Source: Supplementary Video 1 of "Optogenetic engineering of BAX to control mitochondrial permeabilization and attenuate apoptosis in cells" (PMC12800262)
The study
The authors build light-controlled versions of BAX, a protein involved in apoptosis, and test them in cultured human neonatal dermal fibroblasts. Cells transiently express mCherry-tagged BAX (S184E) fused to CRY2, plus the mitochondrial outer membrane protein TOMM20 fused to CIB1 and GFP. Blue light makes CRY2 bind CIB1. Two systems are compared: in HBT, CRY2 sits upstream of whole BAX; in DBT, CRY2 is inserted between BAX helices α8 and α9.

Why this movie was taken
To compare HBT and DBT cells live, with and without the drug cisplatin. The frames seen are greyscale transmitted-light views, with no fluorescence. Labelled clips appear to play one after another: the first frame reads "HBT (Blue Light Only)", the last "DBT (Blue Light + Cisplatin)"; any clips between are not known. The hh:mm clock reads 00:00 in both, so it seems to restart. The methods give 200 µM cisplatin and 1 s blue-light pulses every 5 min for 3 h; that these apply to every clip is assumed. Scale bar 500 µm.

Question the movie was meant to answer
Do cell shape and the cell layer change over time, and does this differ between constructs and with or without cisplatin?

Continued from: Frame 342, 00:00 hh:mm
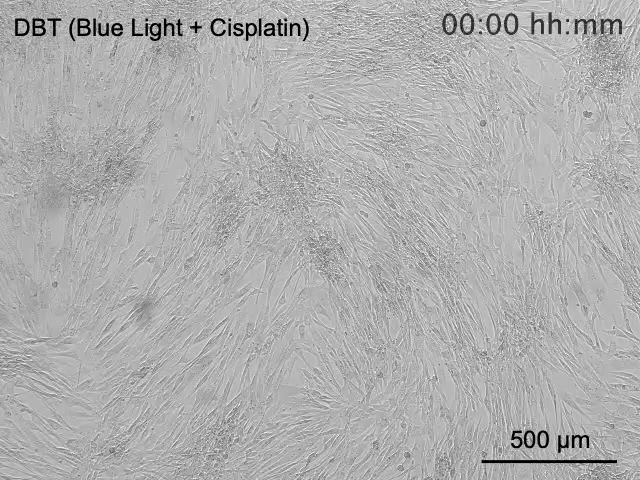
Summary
Fibroblasts hold an adherent layer by balancing actomyosin tension against adhesion. Here blue light should make CRY2-bearing BAX bind CIB1-TOMM20 on mitochondria, where active BAX can form pores and trigger caspases; these molecular steps are not visible. Under light alone, the nearly confluent HBT layer narrowed, opened gaps and tightened its crowded spots by 00:45, tore strand by strand between about 01:00 and 02:00, and drew into local clumps by 03:00, though many spindles stayed attached. The HBT culture with cisplatin began as a gappy network of mostly attached cells. Its cords parted within the first 10 minutes, islands contracted by 01:20, and bare substrate grew from about a third of the field to over half; isolated cells were still shortening at 03:00, when some spindles remained. The DBT culture with cisplatin began nearly confluent. Its spindles thinned, openings widened slightly and single cells rounded in place or were shed, but the layer stayed anchored to 03:00. Each clip ends with a return to its own 00:00, which is not recovery. Loss of anchorage under continuing tension explains the tearing best; apoptosis is plausible but unproven.

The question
Partly. Cell shape and layer integrity clearly change over time: HBT light-only between 00:00 and 03:00, HBT plus cisplatin between 00:00 and 03:00 (network breaking from the first 10 minutes), and DBT plus cisplatin only mildly by 03:00. With cisplatin, HBT ended far more disrupted than DBT, but it started gappier. HBT with cisplatin also broke up faster than without it, with the same baseline problem. Isolated round bodies at least doubled in both nearly confluent cultures, so DBT differs more clearly in holding its layer than in sparing single cells. There is no DBT light-only clip, so cisplatin's effect on DBT cannot be judged. Single fields, no dark or cisplatin-only controls, and no view of expression or BAX location mean that neither construct, light nor drug can be credited as the cause.

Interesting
First, many HBT clumps formed at sites already crowded or disordered at 00:00. Weak substrate anchorage there may let contracting neighbours be reeled in. Moderately sure: sites dark at the start of the light-only clip were clearly more likely than chance to hold clumps at its end, though the central band was a partial exception. Test: map starting density against final clumps in many fields, and repeat with a myosin inhibitor such as blebbistatin.

Second, cords parted and recoiled stepwise, so a few dying cells might dislodge healthy neighbours and layer loss could overstate killing. Recoil is clear; the bystander effect is a guess. Test: mix expressing and non-expressing cells, track mCherry, annexin V and a caspase reporter, and cut single cords by laser.

Third, susceptibility varied: one sparse spindle in HBT plus cisplatin stayed spread until 02:55, then shortened from about 180 to 120 µm by 03:00, and in DBT a spindle pulled in its tail within 5 minutes and was round by 00:30. A variable delay to BAX pores could explain this, but so could cisplatin toxicity. Low confidence, from few cells, one of which touched a strand at first. Test: plate cells sparsely and time BAX recruitment, cytochrome c release and rounding in each cell.

